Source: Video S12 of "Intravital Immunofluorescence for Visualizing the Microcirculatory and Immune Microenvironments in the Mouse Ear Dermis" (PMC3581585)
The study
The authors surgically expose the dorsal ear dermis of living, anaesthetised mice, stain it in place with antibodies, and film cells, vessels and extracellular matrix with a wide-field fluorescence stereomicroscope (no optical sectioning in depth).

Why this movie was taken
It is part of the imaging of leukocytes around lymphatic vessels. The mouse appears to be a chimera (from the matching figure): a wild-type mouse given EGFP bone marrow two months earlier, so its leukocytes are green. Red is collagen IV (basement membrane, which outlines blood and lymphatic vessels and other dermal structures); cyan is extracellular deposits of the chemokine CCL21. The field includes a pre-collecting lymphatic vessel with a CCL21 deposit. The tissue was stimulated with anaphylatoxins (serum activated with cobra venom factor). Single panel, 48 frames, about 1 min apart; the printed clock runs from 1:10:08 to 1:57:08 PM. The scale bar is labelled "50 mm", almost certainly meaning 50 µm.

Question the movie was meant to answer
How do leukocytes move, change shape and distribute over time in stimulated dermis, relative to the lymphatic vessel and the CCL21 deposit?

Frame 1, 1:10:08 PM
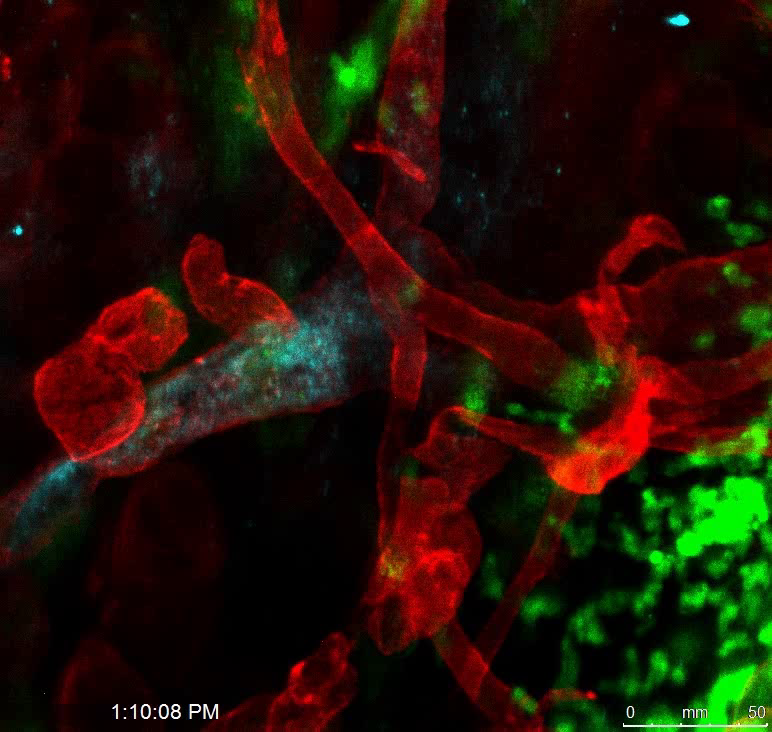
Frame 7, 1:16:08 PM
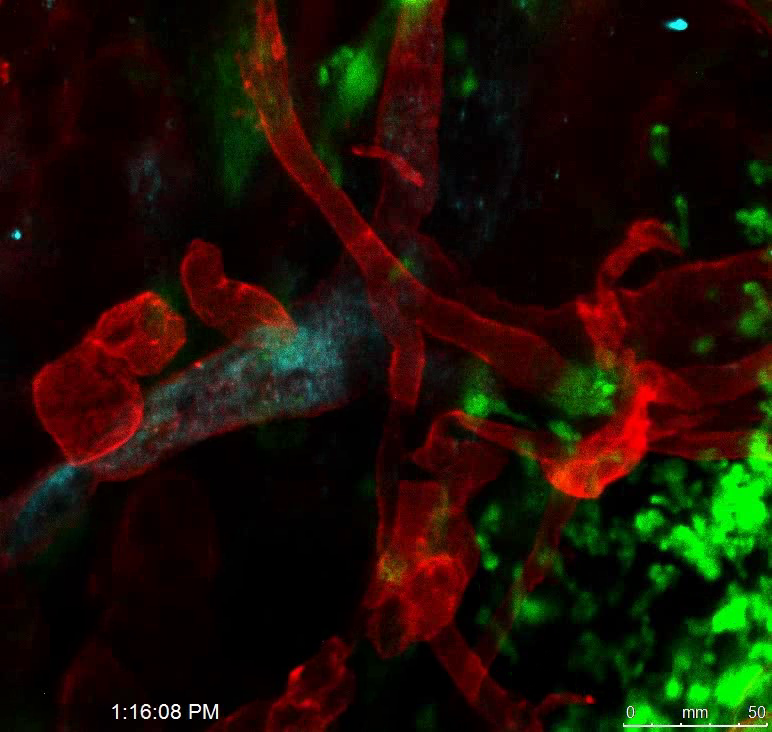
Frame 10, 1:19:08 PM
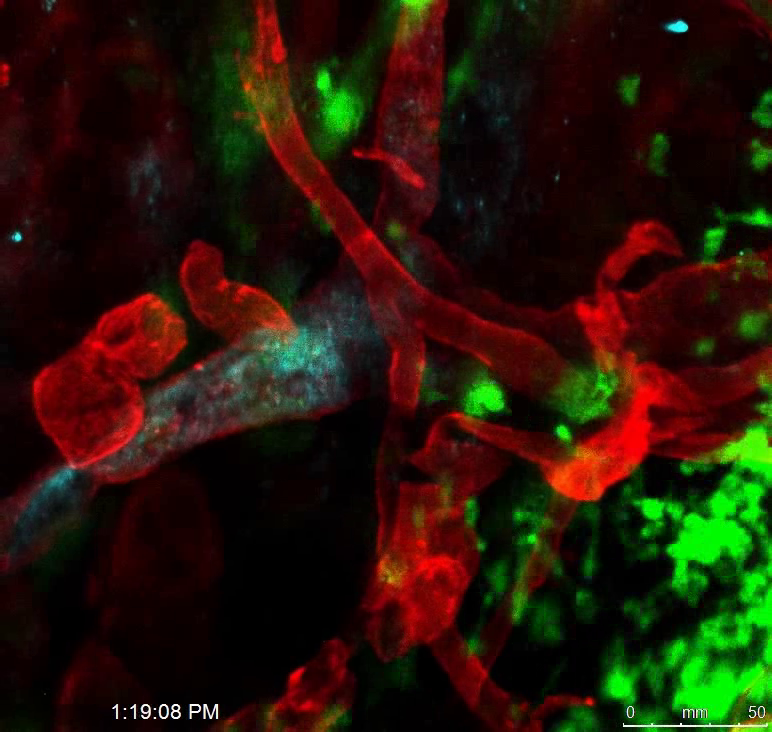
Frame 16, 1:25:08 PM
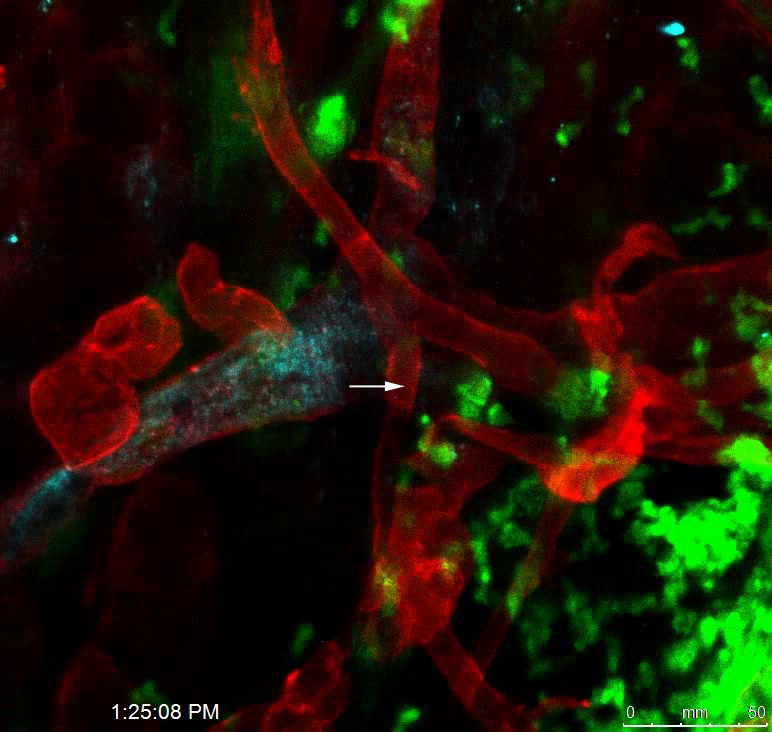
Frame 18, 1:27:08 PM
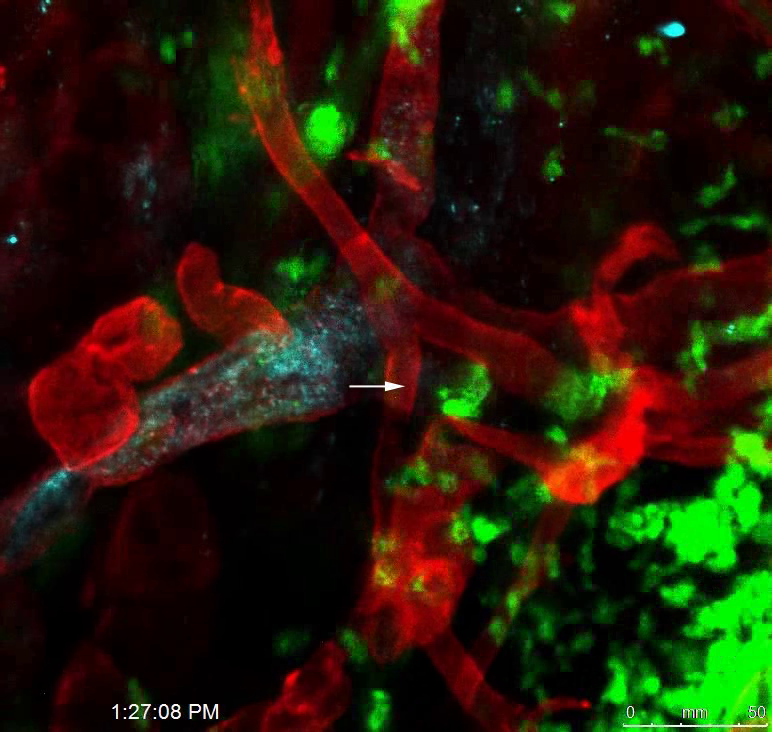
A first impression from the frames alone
After each dispersal the island re-forms at nearly the same place. The frames show the compact island at nearly the same position relative to the node at 1:12, 1:20, 1:25-1:28, 1:38, 1:44, 1:50-1:52 and 1:57, although it frays into separate cells between these times. Attraction only among randomly moving cells should let the centre wander. Inference: a fixed, unlabelled organiser may lie there, such as a damaged host cell, mast cell, resident macrophage, surgical micro-injury or bound complement. Radioresistant host cells would carry no EGFP in this chimera. A matrix pocket that merely traps cells is the main alternative.

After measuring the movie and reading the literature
White-cell clump keeps one constantly lit spot
In one movie of inflamed mouse ear skin, a loose clump of green white blood cells frays and tightens without ever clearing one cell-sized spot, so it does not truly disperse and re-form, and the movie cannot say what keeps that spot lit.

The claim is that a leukocyte clump repeatedly disperses and re-forms at one place, as if an unseen organiser sat there. The decisive tests, tracking cells in the core and staining for candidate organisers, cannot be run on this movie: the green is saturated, frames are a minute apart, and nothing else is labelled. The cause is therefore untested.

The cycle fails. Only 4 of 7 listed compact episodes centre within 5 µm of the site, and the clump's peak slid about 13 µm during the movie. Island brightness has no rhythm and almost no memory beyond a minute. Eleven of 48 frames are dim in the red channel too, so part of the fraying is exposure or focus, though other frames fray at normal exposure. The clump never fully disperses.

The place partly survives. In 48 of 48 drift-corrected frames one cell-sized spot stays lit, never below 195 of 255, while occupancy falls to 0.37 about 14-15 µm away. Crowding simulated with the measured memory never produced a patch as large (0 of 144 runs; 0 of 60). With memory doubled, 11 of 144 did. Over half the movie the neighbouring lower mass has comparable lit patches, one larger; only over 47 minutes does this spot stand out. It is one site in one movie, chosen after viewing.

What is seen is continuous occupancy. The first reader named a persistent EGFP core as the refutation of an organiser, and a persistent lit core is there. It may be a settled donor cell or an arrested leukocyte: it is about one cell wide, and frame 4 shows a round cell on it. It may be traffic through an attractive point: in frames 8, 13 and 39 it is dimmer than nearby cells, and the pattern turns over within two minutes. A collagen pocket is equally untested, and glare may help fill the spot.

None of three other movies repeats it, though none is matched. The paper uses S12 for cells at the lymphatic; Fig 6d crops this cluster out.

The nearest paper opened describes swarms around one non-motile pioneer neutrophil in zebrafish. Fixed foci at wounds and cells leaving transient swarms are also described, as are stable synovial clusters. What remains new is small: one lasting spot, in mouse dermis after anaphylatoxin, of unknown cause. Unsaturated optical sections with photoconversion of the core would separate a settled cell from a cue.

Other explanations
Rivals overlap, so the percentages do not sum to 100.
1. Sessile EGFP+ cell (donor-derived macrophage or dendritic cell) that simply keeps the spot lit: about 35%. Seen for: patch about one cell in size (179-571 px, equivalent diameter about 5-9 µm); static texture correlation 0.15 at lag 30, against 0.03-0.04 at two other dense sites (but 0.29 and 0.42 at two further sites); a separate round cell on the spot in frame 4. Against: in frames 8, 13, 39 the spot is dimmer than neighbours, though lit. Not excluded; the finder named it as a refuter.
2. Matrix pocket or collagen gap: about 25% as a contributor. For: area lacks collagen IV structures. Against: occupancy peaks at a point. Fibrillar collagen not imaged; untested.
3. Unlabelled host organiser: about 12%. Allowed, but no evidence for it; red and blue at the spot are near background, 2-3/255. Wild-type host cells would be dark here, so their absence is not a test.
4. Crowding or mutual attraction alone: about 15%. For: 13 µm drift, off-site compact episodes, matches at memory 0.7 in 11 of 144 runs, comparable spots over 24 min. Against: 0 of 144 at measured memory. Explicit mutual attraction was not simulated.
5. Imaging artefact: explains part of the fraying (11 of 48 dim frames) and may help fill the spot by wide-field glare and saturation; does not explain its fixed position, which persists in normal-exposure frames.

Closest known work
NEAREST: PMC8298094 (opened): zebrafish neutrophil swarms form around one rounded, non-motile pioneer neutrophil. Same: motile cells around a cell-sized labelled focus. Differs: species, defined wound, onset seen, core cell tracked. Left as new: only that one cell-sized spot stays lit for 47 min in a mouse-dermis clump after anaphylatoxin, without a known focal wound.
PMC9038224 (opened): review of swarming in mouse skin; small lesions or few dying cells seed clusters, and cells leave and re-route in transient swarms. Same behaviour in kind; differs in identified cells and triggers.
PMC7372224 (opened): zebrafish clusters sustained by damage signals at the wound core. Same fixed focus; differs: known wound.
PMC6856356 (opened): Cxcr1/Cxcr2 balance clustering and dispersal in zebrafish wounds. Same two opposed behaviours; differs: mechanism tested there.
PMC3329447 (opened): EGFP+ clusters in arthritic mouse synovium, no breakup over six hours. Same: persistent mouse clusters; differs: disease site, fraying not described in the passages read.
PMC9672103 (abstract only): mast cells create extravasation hotspots; a lead only.
Not read, seen only as citations: Park 2018 (neutrophil clustering in mouse ear dermis after phototoxicity, not returned by search), Lämmermann 2013, Uderhardt 2019. Park 2018 could be closer than any paper opened.

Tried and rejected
Wander of the local peak: RMS 18.7 px in a 40-px disc (uniform expectation 28 px), but 126 grid sites gave 5 to 38, median 21, so this test does not single out the site. Periodic cycling: rejected. Connected-component centroid: unreliable because the island merges with neighbours. Colour landmark or channel bleed at the spot: none. Crowding null: 0 of 60 and 0 of 144 runs matched at measured memory; 11 of 144 matched at memory 0.7. The narrower smoothing (8 px) partly builds the observed spot into the null, so it is the harder test. The null assumes Gaussian clumps and stationary occupancy and does not model drift or mutual attraction. Uniqueness: rejected over 24-min halves, and two other always-on patches exist in the frame at (448,751) and (29,674). Single cells could not be tracked in the saturated cluster.

